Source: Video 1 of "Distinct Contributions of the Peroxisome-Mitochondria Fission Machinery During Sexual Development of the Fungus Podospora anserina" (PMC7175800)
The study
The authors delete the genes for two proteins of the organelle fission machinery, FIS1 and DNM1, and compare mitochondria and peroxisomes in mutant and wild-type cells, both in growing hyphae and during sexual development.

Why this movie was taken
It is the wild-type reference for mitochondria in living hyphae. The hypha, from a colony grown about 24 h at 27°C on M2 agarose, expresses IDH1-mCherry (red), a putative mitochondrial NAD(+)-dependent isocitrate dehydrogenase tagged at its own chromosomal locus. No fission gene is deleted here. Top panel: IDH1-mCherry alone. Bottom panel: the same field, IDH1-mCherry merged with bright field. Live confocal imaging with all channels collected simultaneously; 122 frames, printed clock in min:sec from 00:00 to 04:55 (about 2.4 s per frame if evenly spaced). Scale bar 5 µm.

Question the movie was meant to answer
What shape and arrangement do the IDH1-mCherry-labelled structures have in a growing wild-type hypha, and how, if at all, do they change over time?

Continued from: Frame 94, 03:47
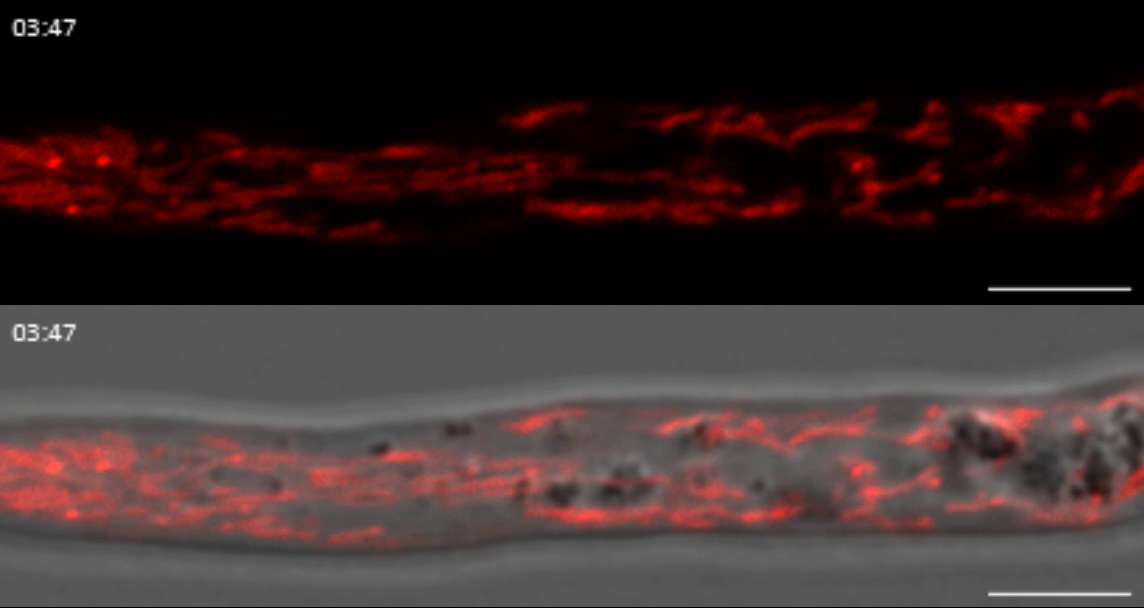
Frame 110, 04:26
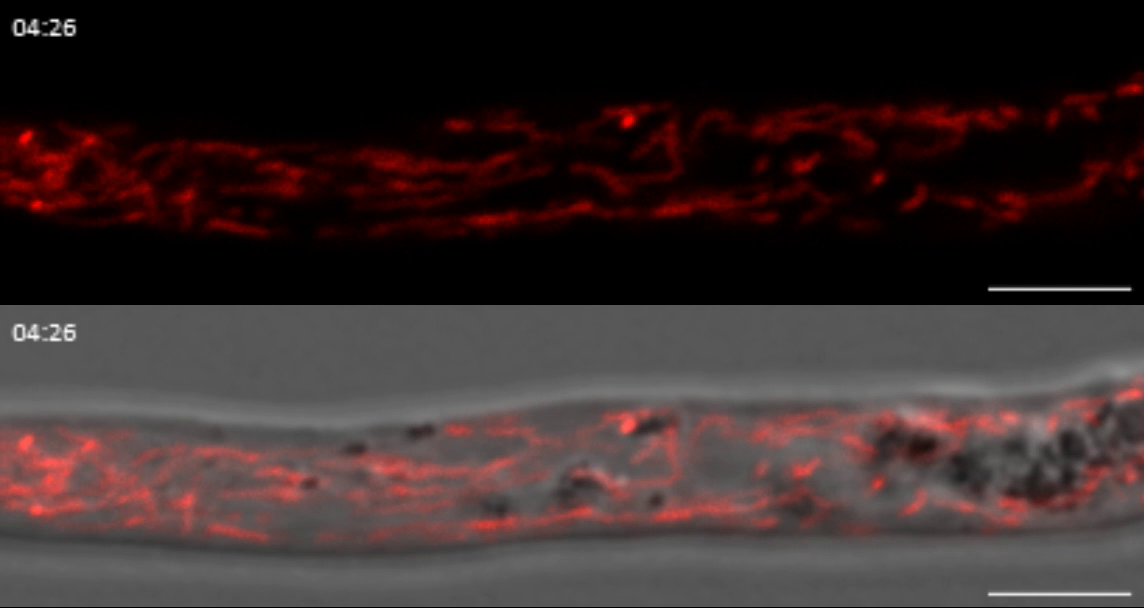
The mitochondrial array stays thread-like while forward cytoplasmic movement continues unevenly. Most granules gain about 0.8–2.7 µm, but the small dark spot taken for a nucleolus gains about 3.6 µm, roughly 1.5 µm of it in the 5 s from 04:01 to 04:06. Such a burst suggests active transport.

Meanwhile a thin thread emerges from mitochondria clustered around an upper cortical granule, hooks inward at 04:04 and spans roughly 2 µm across the hypha by about 04:13. Tubule extension is plausible, although a thread coming into focus could look similar. It ends up just behind the spot, with the smooth body behind it, so the nucleolus reading now looks weaker; the spot may be a separate particle.

Behind that body, the bridged column is also dynamic. Its arm straightens into an oblique thread that seems to meet the lower bundle by 03:59–04:06, compacts by 04:18, then gives way to several short, separate pieces by 04:26. This is a reasonable fission candidate, but loosening contacts or focus change would look similar, and the earlier bridge no longer supports lasting fusion.

Elsewhere, a bright round mitochondrion at the front of the upper cortical granule advances about 1 µm with it after 04:06, by contact or shared flow. The front cluster opens into a looser tangle, while the lower threads form a longer, nearly continuous strand, perhaps by alignment.

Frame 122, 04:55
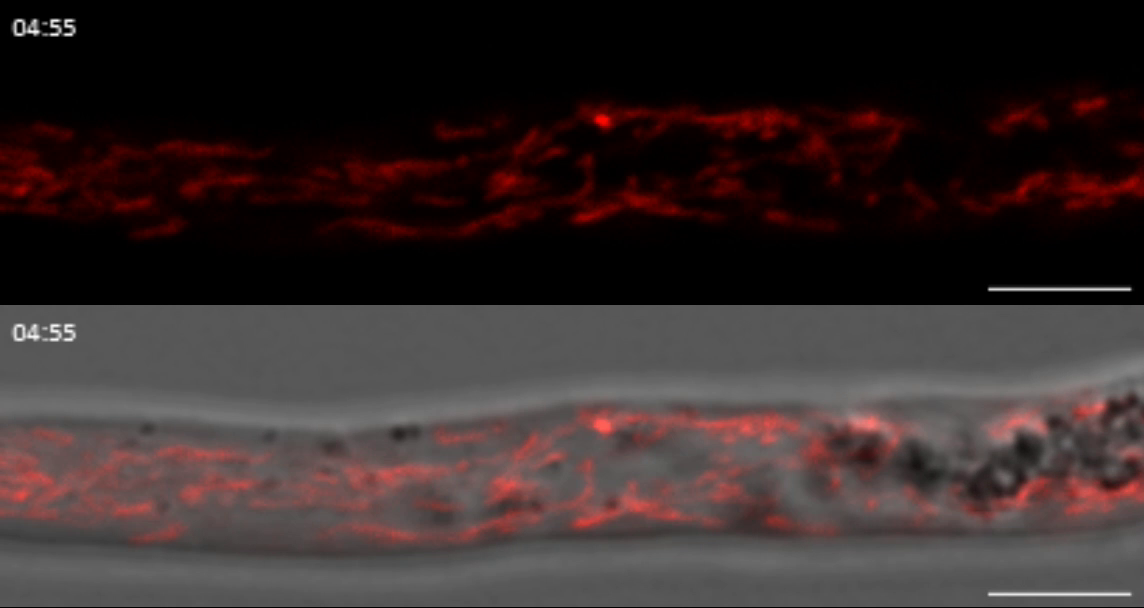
The hypha's inner cytoplasm now moves faster than that under its upper cortex. The smooth body and mid-hypha granules gain about 2 µm and the leading part of the dark granular mass behind them about 1.5–1.9 µm, but two upper cortical granules only about 0.6–0.7 µm. At 03:07 the upper granules outran stalled inner ones, so steady drag at the wall cannot be the whole explanation; flow or attachment probably shifts locally. The mass lies about 38 µm behind the tip's extrapolated position, where lipid droplets accumulate in *P. anserina* leading hyphae (PMC12427119), so it probably consists of droplets.

The bright round upper mitochondrion also lags, creeping about 0.5 µm by 04:40, then nearly stopping. It ends at the front of the upper strand, in contact or fused. Mitochondria bend around the smooth body, framing it by 04:50 as the crosswise thread at its front advances with it. The long lower strand separates into several stretches, supporting transient alignment over lasting fusion. A gap of about 3 µm opens in the upper strand beside the granular mass; sliding apart or focus loss is likelier than fission alone.

Across the movie, wild-type mitochondria stay mostly thread-like and axial, with some round forms, while continually rearranging. Flow, probable motor transport and large organelles shape this array; individual fusion and fission events remain unresolved.

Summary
A *Podospora* hypha grows by adding wall and membrane at its apex while cytoplasm moves up behind. This one extended steadily at about 4 µm/min until the tip left the field near 03:00. Its mitochondria, marked by IDH1-mCherry, kept pace as mostly slender, axial threads. They packed most densely behind the apex and left a fluctuating free zone of about 1–2.5 µm, probably rich in secretory vesicles.

Bulk flow carried much of the array, but it was neither steady nor uniform. Between 02:43 and 03:07 inner granules almost stopped while those under the upper cortex kept moving; by 04:55 the inner cytoplasm was the faster part. Individual mitochondria also departed from the flow. A probable single round one ran at about 0.35 µm/s by 02:11, paused, then ran again from 02:26 to 02:36, while another moved backward between 02:48 and 03:00, when local backflow may have helped. Motors probably drove the fast runs, although none is labelled. From 03:07 threads bent around a smooth body, perhaps a nucleus or vacuole. From 03:47 to 04:26 a thread bridged, straightened and then gave way to short pieces, and from 04:01 another thin thread extended across the hypha. The array stayed thread-like throughout.

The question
The movie answers the question partly. It clearly shows that wild-type mitochondria are mostly slender threads along the hyphal axis, with some round forms, dense behind the tip and looser or cortical farther back (0000, 01:13, 02:24). This matches the elongated, tip-dense network described in other wild-type leading hyphae (PMC12427119). Their arrangement changes within seconds: a shorter-threaded mesh at 02:24 gives way, in part, to longer strands by 03:07, yet at 04:55 the population is still thread-like. The large bright spheres, well over 1 µm across, that appear in the study's *fis1* and *dnm1* deletion movies are not seen here.

How threads gain or lose length remains unresolved. Single-plane views cannot separate fusion or fission from overlap, sliding or focus loss, and the dimmer late signal, about half its starting brightness, could hide thin connections. One wild-type hypha, followed for five minutes, cannot by itself show what FIS1 or DNM1 contributes.

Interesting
1. Mitochondria repeatedly approached and fell back from the apex although growth stayed steady (00:48–02:43). Vesicle crowding may limit entry only loosely. The fluctuation is clear, the cause a guess. Co-imaging a vesicle marker in fast z-stacks would test it and exclude focus changes.

2. Round mitochondria ran, paused and sometimes reversed (01:32, 02:11, 02:36, 03:00). Small mitochondria may be easier motor cargo, which would link division to distribution. I am fairly confident that the fast forward runs exceed flow, less so of the reversal's cause or organelle identity, and the link to division is speculative. Tracking photoconverted mitochondria in wild-type and *DNM1*-deleted hyphae, with and without microtubule or actin drugs, would test it.

3. A smooth body moved unevenly as mitochondria bent around it (03:20–04:55), inner and cortical cytoplasm took turns moving faster, and a dark granular mass, probably lipid droplets, advanced behind. Large organelles may obstruct and reshape the array and divert flow around them. The bending and the uneven flow are clear, but whether the body pushes threads or shares tracks with them is not. Nuclear, vacuolar, lipid and microtubule markers would identify the bodies and separate these options.

